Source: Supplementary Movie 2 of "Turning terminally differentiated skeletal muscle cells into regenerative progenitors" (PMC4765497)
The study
The authors work with newt and mouse skeletal muscle cells, in culture and in regenerating newt limbs, and test how a programmed cell death response relates to the fate of differentiated, multinucleate muscle cells.

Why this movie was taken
To follow genetically labelled mouse C2C12 myotubes live. Two myoblast lines were mixed and fused: one carries a cherry-to-nuclear-YFP loxP reporter, the other Cre under the muscle creatine kinase promoter, active only in differentiated myotubes. Red is cherry (unrecombined reporter); green is nuclear YFP, switched on in myotube nuclei after fusion. Myotubes may show both colours if not all reporter copies recombined. The protocol is staurosporine (pro-apoptotic) for 2 days, then growth medium with DIDS (blocks a mitochondrial anion channel) and Q-VD (pan-caspase inhibitor); the frame of the medium change is not marked. Single merged panel, 10x objective, one image per hour according to the methods; no clock or scale bar is visible in the frames supplied. White arrows were added by the authors.

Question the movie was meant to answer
What happens over time to a labelled myotube and its YFP-positive nuclei during this sequential treatment?

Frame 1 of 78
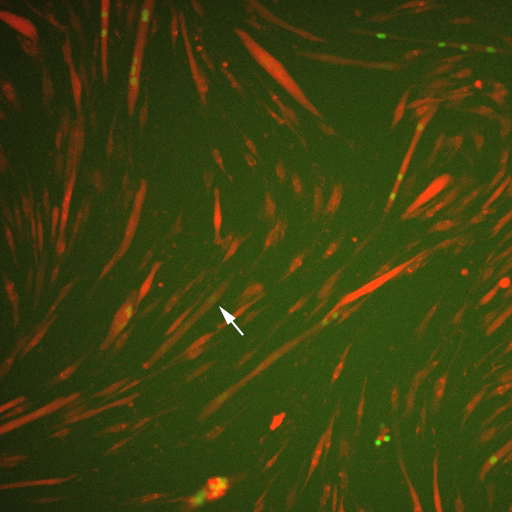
Skeletal muscle fibres form when myoblasts leave the cell cycle, align and fuse into myotubes, syncytia whose many nuclei share one cytoplasm and normally do not divide again. The labelling here exploits that fusion: Cre made from the muscle creatine kinase promoter reaches reporter nuclei only through shared cytoplasm, so nuclear YFP marks a differentiated, fused cell. YFP made in that cytoplasm can probably enter neighbouring nuclei too, so a YFP-positive nucleus need not itself have recombined. The experiment asks whether a myotube pushed toward apoptosis by staurosporine, then shielded from caspases by Q-VD and given DIDS, dies, recovers or loses its syncytial organisation.

At this point most of the culture is intact. Several long myotubes hold YFP-positive nuclei spaced in single file along cherry-filled cytoplasm, consistent with incomplete recombination, while one thin myotube has bright YFP nuclei and little cherry, suggesting near-complete recombination. Many shorter, cherry-only spindles are probably unfused reporter myoblasts; unlabelled Cre-line cells may occupy the dark gaps. The arrowed myotube is slender and attached, with only faint YFP. A few compact, rounded bodies, some YFP-bright, look like dying cells or debris, but whether staurosporine caused them cannot be judged from one frame.

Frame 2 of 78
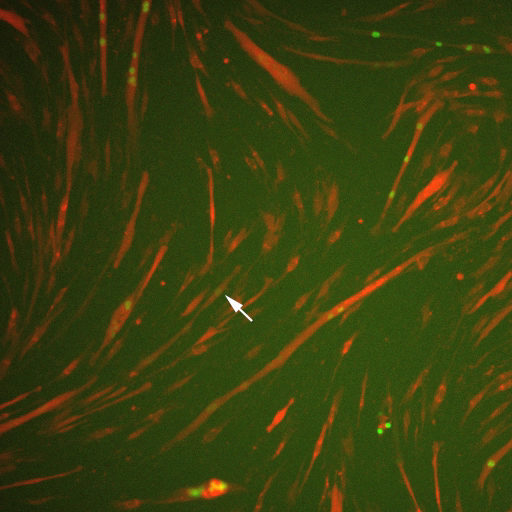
The arrowed myotube is lengthening and thinning while it stays attached. Its two ends have moved apart, and the cytoplasm between the faint YFP nucleus near its upper end and the broader lower part has narrowed to a thin neck, though the two parts still look continuous. Opposed pulling by its motile ends, or weakening of the cytoskeleton by staurosporine, a broad kinase inhibitor, could produce this. It is too early to call it fragmentation.

The long neighbouring myotube has also extended. Its cherry, previously concentrated in one bright segment beside a dim one, is now more even along its length. This suggests cytoplasm mixing, possibly after a cherry-rich cell fused with it, but redistribution within a single syncytium would look similar. Its paired YFP nuclei remain together.

Elsewhere, a compact cherry cell has spread into a spindle and the YFP-bright clump has extended processes, so at least some rounded bodies I read as dying were viable. No widespread death is visible yet.

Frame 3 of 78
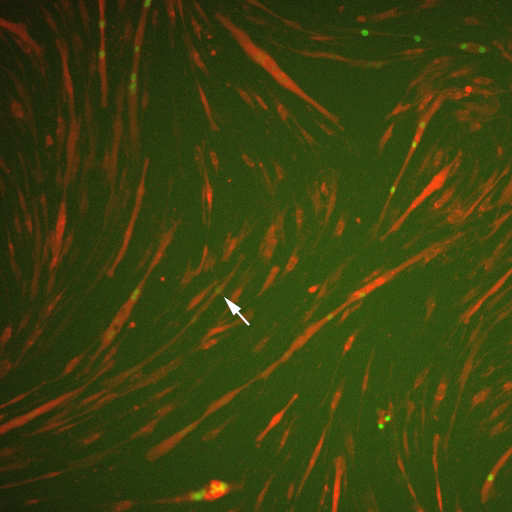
Nuclei are travelling along the inside of the myotubes. In the long neighbouring myotube the paired YFP nuclei have separated: one has hardly moved while the other has shifted up the fibre. Nuclei in two other myotubes also change their spacing. In other cultured myotubes, kinesin and dynein move nuclei along microtubules, so probably the transport machinery still works here. Local stretching could contribute.

The same myotube has become uneven, with swellings joined by narrower stretches. Its lower end, tapered before, is now blunt but has not drawn back, which fits an advancing end filling with cytoplasm better than retraction. Its cherry is also spread more evenly: the bright upper segment was about two and a half times as bright as the lower half one interval ago and is now about one and a half times. That strengthens the case for cytoplasm mixing within one syncytium, though whether a recent fusion started it is not shown.

The arrowed myotube remains a thin, continuous strand with a faint YFP nucleus, and perhaps a second one further down, so its neck has not progressed to a split.

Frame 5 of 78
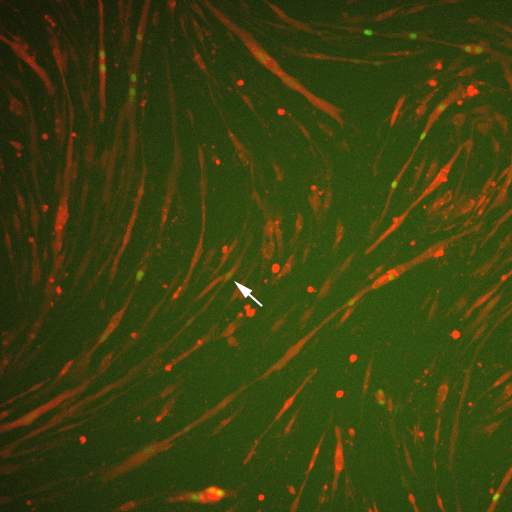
The mononucleate cells have begun to die while the myotubes hold on. Small cherry-only spindles across the culture, probably unfused reporter myoblasts, have rounded into bright, compact balls. Near the long neighbouring myotube, two pulled in within about an hour, one trailing a thin retraction fibre, and were detached-looking spheres by the next image. Mitotic cells round too, but so many at once, some in clusters with small fragments, points to apoptosis, probably driven by staurosporine. In other cells, caspase-cleaved ROCK1 powers such contraction (PMC8087448); caspase activity is not reported here.

No labelled myotube has clearly collapsed. This fits work on C2C12, where differentiated cells resist cytochrome c because Apaf-1 falls and XIAP can then hold caspases in check (PMC2658743). The long neighbour's lower tip has pushed further outward and tapered again, so that end is still spreading. Its two YFP nuclei have both shifted up the fibre. The arrowed myotube remains a thin strand, its faint YFP nucleus further up and a second faint one more convincing below.

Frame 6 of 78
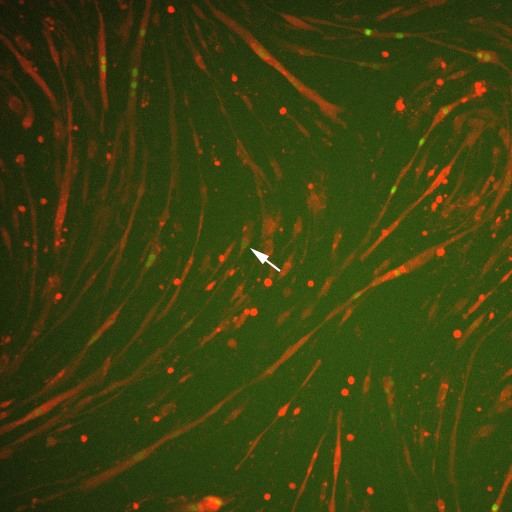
The arrowed myotube is stretching its nuclei further apart. The faint YFP nucleus the authors follow has advanced with the upper end, while the second faint nucleus below has hardly moved, so their separation has grown by more than half. A motile leading end pulling against an anchored lower part would explain this, perhaps with nuclear transport. The cherry between them is now too dim and patchy, among overlapping spindles, to tell a thin bridge from a break, so fragmentation remains unproven.

Mononucleate cells keep dying. A smooth cherry spindle became a lobed ball surrounded by fragments within one interval, which favours apoptosis over mitotic rounding.

Other labelled myotubes remain extended. The long neighbour pushes its lower tip outward as its YFP nuclei drift the other way. In another, one nucleus moves toward a stationary one while a pair moves away. Uniform stretching cannot produce that mixture, so it strengthens the case for active, probably microtubule-based transport.

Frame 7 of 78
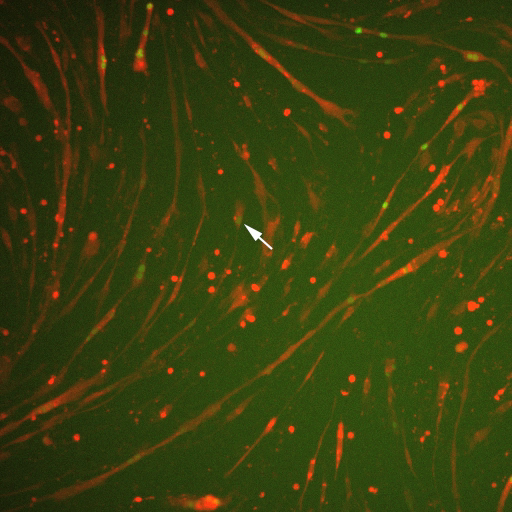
A labelled myotube has now given way. The fibre on the upper left, a long strand with three YFP nuclei in file, has let go below and recoiled within one interval into a short, cherry-bright club with a blunt end. Its nuclei were carried upward with the cytoplasm. Myotubes are under tension, so loss of distal adhesion, probably under staurosporine, would make one snap back. The cherry probably brightens because the cytoplasm has thickened. Its nuclei still look whole, so this is retraction, not proven apoptosis.

The arrowed nucleus has advanced again while the second stays near the lower part, whose upper end now tapers sharply. A faint thread trails from the arrowed body toward it. That suggests a very thin bridge, but overlapping cells leave continuity unproven.

More mononucleate spindles have rounded up. The long neighbour keeps extending its lower tip, but its paired YFP nuclei now move apart in opposite directions, ending their shared drift.

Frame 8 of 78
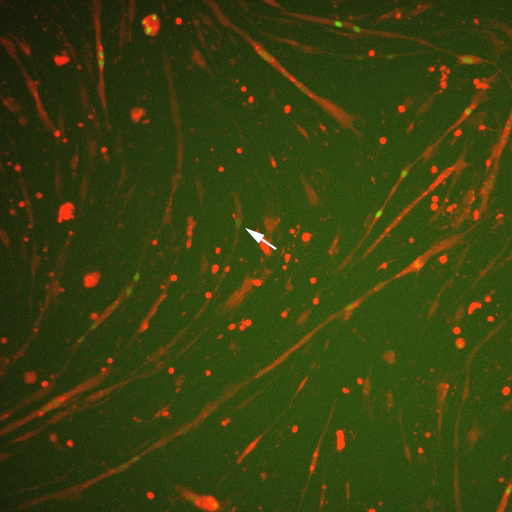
Collapse has now spread to several myotubes, so differentiation delays death here rather than preventing it. The fibre that recoiled in the last interval has balled up, with several YFP-bright spots crowded at its edge; these could be its gathered nuclei or fragments of them. The thick cherry fibre to its left has lost most of its long strand, and a large, lobed, bright mass now sits along its former path. Another thin strand has shrunk to a row of beads. Lost adhesion plus actomyosin contraction, probably driven by staurosporine-induced apoptosis, would explain both forms, and strengthens the case that the earlier recoil was an early step in dying.

The arrowed cell resists: it has narrowed again, keeps its smooth YFP nucleus, and trails a clearer thread toward the lower part. That favours a surviving bridge, though overlap still prevents proof.

In a surviving myotube below and to its left, two touching YFP nuclei have separated along the fibre, so nuclear movement continues.

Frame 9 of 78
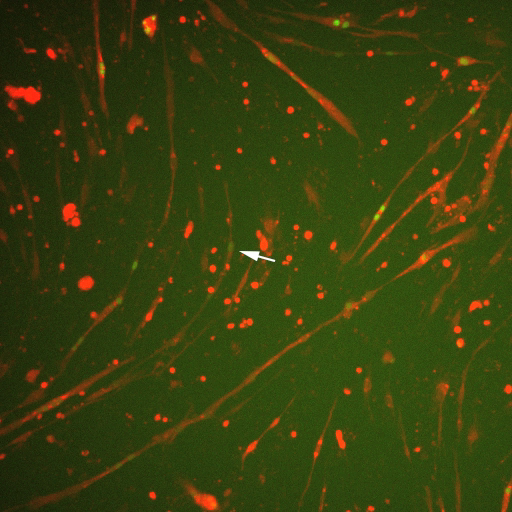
The arrowed myotube now looks like one continuous syncytium. A thin cherry strand runs from its upper process, past the YFP nucleus, into the broader lower part, so the trailing thread was most likely a genuine bridge. The nucleus has reversed and moved down the strand, and the faint second YFP signal appears to have moved up, so their separation has shrunk. The nuclear spread I described earlier was therefore not a steady step toward splitting.

Transport elsewhere is fast and locally directed. In a myotube to the right, one YFP nucleus has run down the fibre to join an almost stationary partner while a third stayed near the top, which favours motor-driven movement over whole-cell contraction. In the surviving myotube to the left, the two separating nuclei have moved further apart.

Death continues alongside. An extended cherry fibre at the upper left has collapsed into a bright lobed mass, and an earlier collapsed mass has resolved into rounded lobes, consistent with apoptotic blebbing.

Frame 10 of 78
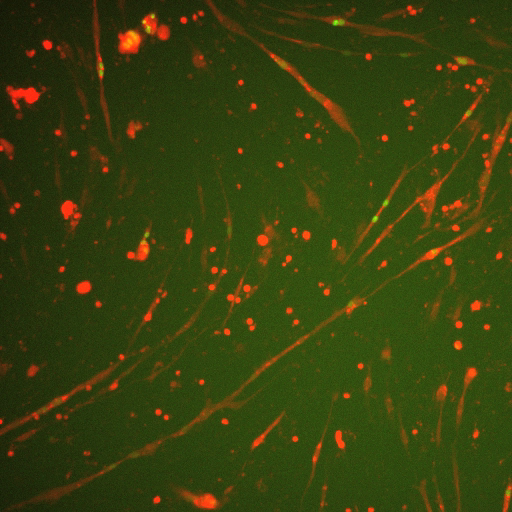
Retraction has now taken the left-hand myotube whose separating YFP nuclei I had been following. Within one interval its long lower part released and the cytoplasm recoiled upward into a cherry-bright club, sweeping the YFP nuclei together near the upper end. At least two remain smooth and compact, so gross nuclear fragmentation has not accompanied the collapse. Active nuclear spacing one interval earlier therefore did not predict survival. Failure of distal adhesion under actomyosin tension, probably caused by staurosporine, fits this speed best. A long, thin cherry strand above it has also vanished as a bright mass with YFP signal appeared near its former upper end, possibly the same cell recoiled.

The arrowed myotube remains a continuous thin strand. Its YFP nucleus has moved up again, so it shuttles rather than drifts one way. Its middle has thickened while the lower part has thinned, perhaps because cytoplasm is shifting upward. To the right, the paired YFP nuclei have parted, and their fibre has narrowed to a thread between them and the third nucleus, without a proven break.

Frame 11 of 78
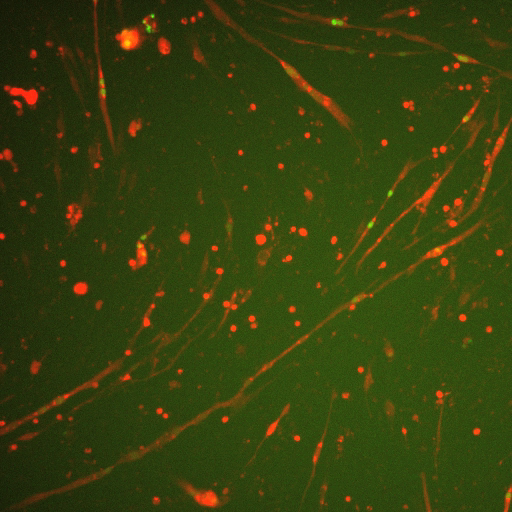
Two processes advance: the arrowed myotube's bridge is thinning almost out of view, and cells that had already collapsed are breaking up. The faint YFP nucleus of the arrowed myotube now sits in a short spindle whose upper process has shortened. Below it, cherry fades to a barely traceable thread, partly hidden by rounded dead cells, before the lower part, which has become thinner and kinked and keeps the second, fainter YFP nucleus. A very thin bridge is the better reading, and a break is not shown.

At the upper left, the balled-up myotube has lost nearly all its cherry, leaving a cluster of YFP-bright specks. Probably its membrane became leaky and soluble cherry escaped, while YFP stayed in condensed nuclear fragments, consistent with late apoptosis turning into secondary necrosis. A nearby cherry mass has split into small lobes, like apoptotic bodies.

The recently recoiled left-hand myotube still keeps compact YFP nuclei. The long neighbour remains extended, and in the right-hand fibre the paired nuclei have roughly doubled their separation, so survivors still move their nuclei.

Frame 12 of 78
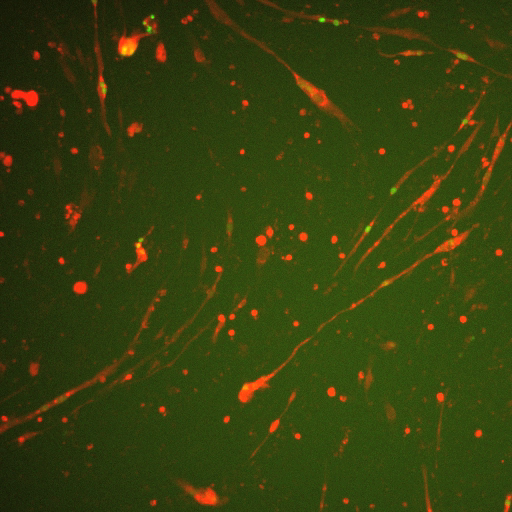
The longest myotube, running diagonally below the arrowed cell, has lost its distal anchorage. Its lower third has recoiled within one interval into a swollen, cherry-bright club with YFP signal inside, probably from the nuclei that lay in the lost stretch. A thin, beaded strand still links the club to two smooth YFP nuclei that moved toward the other end. A cell under tension losing adhesion, probably under staurosporine, would do this.

Another route is thinning between nuclei. In the right-hand fibre the paired nuclei have parted further, and cherry now fades out between them, leaving each with its own tapered piece. A gap also interrupts the long fibre near the top, beside its separated YFP pair, while the thinner one below it has shortened and drawn its nuclei together. These could be true breaks or undetectably thin bridges, and neither proves viable fragments.

The arrowed nucleus stays in its short spindle, joined to the lower part by the same barely traceable thread, and its distance from the second YFP nucleus has hardly changed. That myotube has thinned severely but has not been shown to break.

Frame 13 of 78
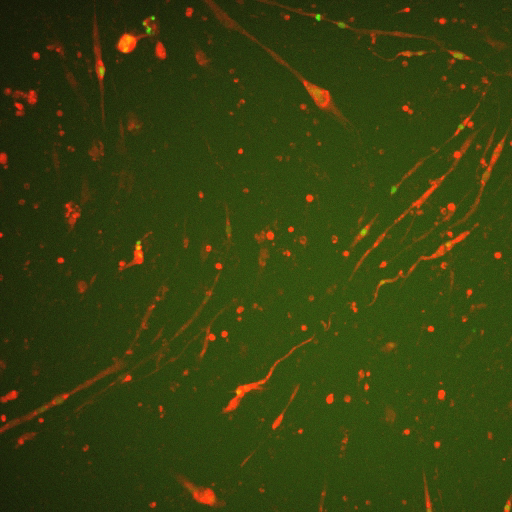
The long diagonal myotube has broken in two, the clearest fragmentation so far. The strand that joined its lower club to the upper nuclei is gone. Each half now ends in a kinked, slack process, with a small curled scrap probably left between them, so the bridge most likely snapped under tension and recoiled. Both pieces carry YFP signal: one spot below, two above. The lower club has lost its rounded end and pushed out a tapered process, so it is re-spreading rather than rounding up. This is a mechanical break into nucleated pieces, not orderly cytokinesis, and their survival is unproven.

In the right-hand fibre, the lower YFP-nucleated piece has shortened into a separate spindle, strengthening the case for a true break there. By contrast, cherry again spans the gap I noted in the long fibre near the top, so that was probably a thin bridge.

The arrowed nucleus remains in its short spindle, and a faint cherry thread can be followed past a rounded dead cell to the lower part and its second YFP nucleus, so that myotube still looks continuous. Meanwhile a large cherry ball at the left has faded, consistent with membrane leakage after death.

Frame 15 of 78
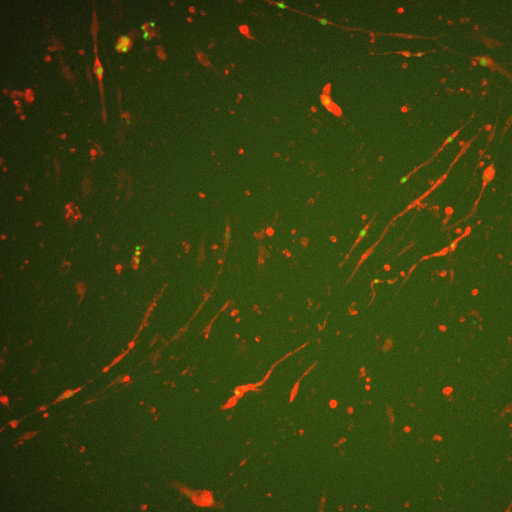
Tension is breaking more myotubes into unequal pieces. The large upper-centre myotube first lost its upper anchorage, leaving a bulb on a thinning strand; within the next hour the strand gave way, leaving a small cherry-only piece and a contracted, bent club holding the YFP signal. The lower-left myotube also divided abruptly into a YFP-nucleated spindle and a long strand with a blunt, retracted end. A thread may still join them. At the right, another myotube released its upper end and gathered into a bulb while its lower process held.

Retraction can precede death: the left-hand club I described as keeping compact nuclei has lost most of its cherry, leaving a row of YFP-bright bodies, and the upper-left ball has faded similarly. Probably their membranes leaked soluble cherry. The right-hand spindle that separated earlier still survives, with a smooth YFP nucleus.

The bridge of the arrowed myotube has become easier to follow, running from its YFP nucleus to the lower part with the second nucleus in it. Cytoplasm can therefore still refill a thread that had nearly disappeared.

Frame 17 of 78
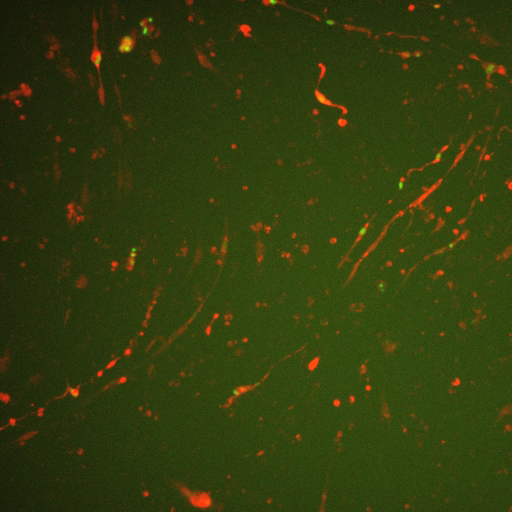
Fragmentation is producing pieces with different fates. In the two-nucleus myotube at the right, the thin stretch has snapped in the last hour: the upper part ends in a wavy, slack process, while the lower YFP nucleus keeps only a scrap of cherry. That again fits rupture of a tensed bridge, not orderly division. The kinked YFP strand, probably from the diagonal break, has become a small round body with YFP specks, so it is probably dying. The neighbouring bulb-shaped myotube has also vanished, by detachment or lysis.

The contracted upper-centre club, however, has re-extended processes from both ends around its YFP-bearing middle, and its lower tip shed or separated from a cherry ball. Recoil is therefore not always immediately followed by death.

On the lower left, the long strand is beading, and the YFP spindle has contracted into a compact, branched body. The arrowed myotube remains extended, with cherry running from its smooth nucleus into the lower part, supporting an intact bridge.

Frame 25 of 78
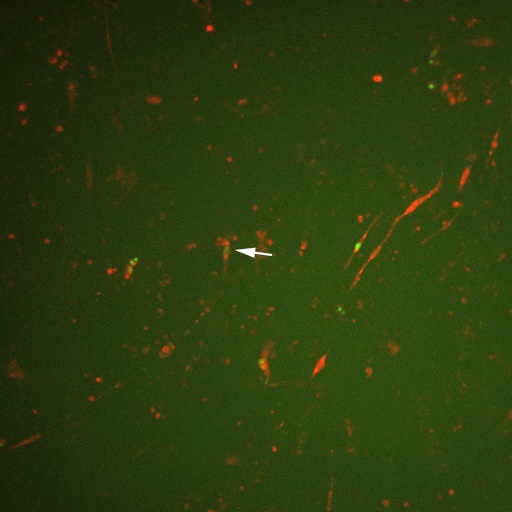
The arrowed myotube has fragmented. Its lower end let go and drew in, and about five images before this one the thread between its two YFP nuclei snapped, leaving the brighter nucleus in a short, attached spindle. The lower piece took the second, fainter nucleus, rounded into a ball and is now a dim remnant, so the two nuclei met different fates. A single visible YFP nucleus does not prove the survivor is mononucleate, since an undetected nucleus could remain.

Other pieces died. The upper-centre club kept its shape for hours, then abruptly shrank and lost most of its cherry, probably by membrane leakage; its re-extended processes were therefore not recovery. Both YFP-nucleated halves of the broken right-hand myotube rounded into small bodies.

The faded club, those bodies, the beaded lower-left strand and many dead cells then vanished together within the last interval, while spread cells stayed put and the diffuse background in the cherry channel fell by about an eighth. That suggests a medium exchange, probably the unmarked change to DIDS and Q-VD. If staurosporine was added at the start, two days in 24 images would mean nearer two hours per image than one. Among survivors, the slender YFP spindle remains extended, and the thick cherry fibre has retracted its upper end and grown a new taper.

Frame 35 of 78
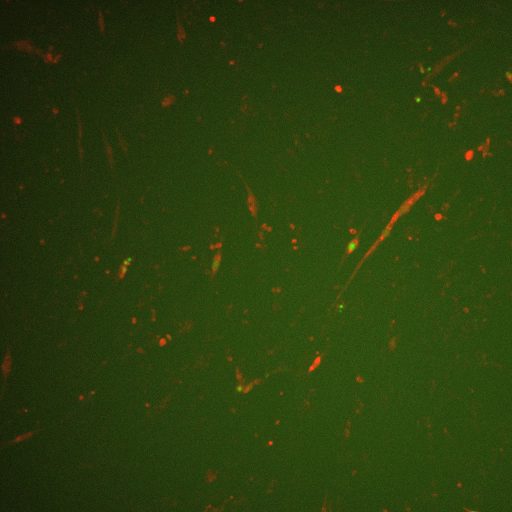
The survivors have shifted from breaking up to remodelling and spreading, which fits removal of staurosporine with caspases blocked, although this movie cannot separate the two. The followed piece has stayed attached and re-spread from a small remnant into a tapered spindle with a clearer, single YFP-positive region. It has therefore outlived fragmentation by many hours, but shows no division.

The slender YFP spindle has shortened gradually into a thicker body with a larger-looking YFP nucleus, while keeping thin processes, so this is contraction without collapse. The thick cherry fibre has filled its narrow neck, probably by moving cytoplasm along the syncytium. Faint YFP patches in it may be weakly labelled nuclei.

Cherry-only cells are motile again: an irregular cell beside the followed piece polarised and migrated away, and spindles have appeared at the upper left by spreading, migration or division. At the right, a cherry spindle rounded abruptly at the end, which could be mitosis or death.

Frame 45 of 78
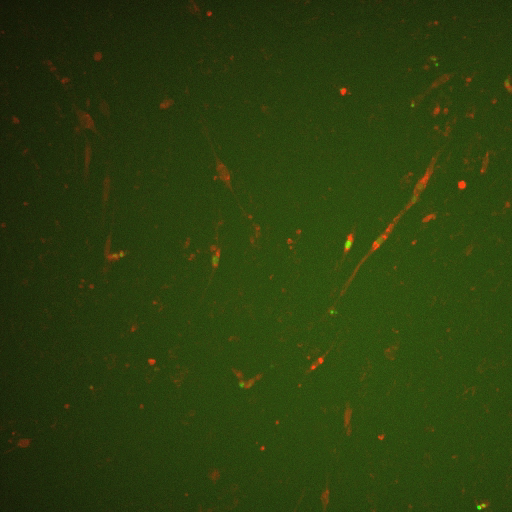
Surviving muscle is still reorganising its interior rather than dividing. In the thick cherry fibre, cytoplasm that filled one long segment has gathered gradually into two swellings, each with a faint YFP-positive region, joined by a narrowing stretch as the upper end extends. Nuclei carried apart with their surrounding cytoplasm would explain this. It resembles the necks that preceded earlier breaks, but the bridge is intact.

The followed piece keeps one faint YFP-positive region and has extended a long, fine lower process, so it remains attached and able to spread. In the neighbouring YFP spindle, the nucleus has become smaller, narrower and brighter over several hours. Compression by the slimming cell or early condensation could cause this; it has not fragmented.

Mononucleate cherry cells keep migrating: one shortened and broadened, then became a spindle again without dividing. The cell I thought might be entering mitosis has stayed a single ball for about ten hours, so death is more likely.

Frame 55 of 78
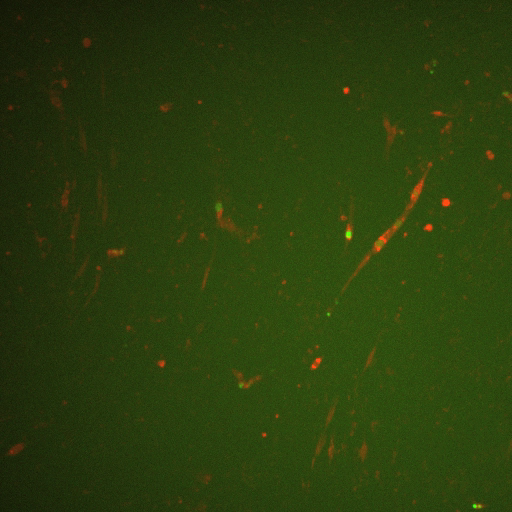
The followed piece has split again, this time without a second visible nucleus. Over the last few images cherry-bright cytoplasm gathered in its long lower process, the stretch above thinned, and the process separated as a slim spindle with no detectable YFP. It could be an anucleate fragment or hold an undetected nucleus; an overlapping myoblast is less likely because the process was seen to extend from the piece. The nucleated part has climbed on with one smooth YFP nucleus at its upper end. The cherry body touching it is a mononucleate neighbour: it contracted above, re-spread as one cell without visibly dividing, and migrated down against the piece.

The thick fibre is a working syncytium: one faint YFP nucleus left the upper swelling, passed down the narrow bridge over several hours to sit beside the lower nucleus, then parted from it slightly. I earlier read two labelled regions moving apart; there are at least three nuclei, and the bridge carries traffic.

Some unfused reporter myoblasts are probably cycling. Well below the thick fibre, one became two compact bodies that were soon replaced by separate spindles, and thin spindles multiplied at the left and bottom, though migration could add some. In the YFP spindle, the nucleus is compact and rounded but unfragmented, so its fate stays uncertain.

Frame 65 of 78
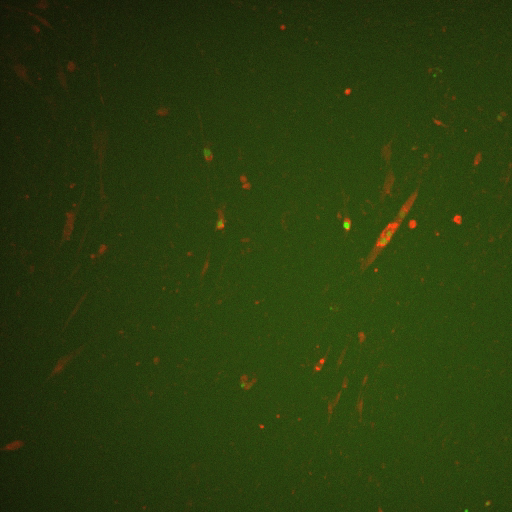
The followed piece has given rise to two YFP-positive cells, most likely by division. Its single nucleus shrank by about a third in area and brightened as the piece shortened around it, with cherry at both ends; one image later two nuclei lay one below the other. That compaction is the best candidate for mitosis here, though chromosomes are not resolved and two overlapping nuclei parting as a binucleate fragment split remains possible. The nuclei kept separating for about six more images, to roughly eight times their first distance, until the lower cell contracted and turned back upward. The authors arrow both. The upper nucleus has its own small cherry body; the lower lies in a larger one that may include an overlapping neighbour. If this was mitosis, muscle-derived material re-entered the cell cycle, but division says nothing about lost muscle identity.

The shed, YFP-negative process stays attached as a narrow spindle. The neighbour that touched the piece moved away without acquiring YFP, so it did not fuse, and has just become two touching balls, probably daughters, though death could look similar.

The thick fibre stays multinucleate: it shortened gradually by more than a third, thickened and crowded two nuclei together, showing slow retraction without breakage. The YFP spindle's compact nucleus neither fragments nor divides.

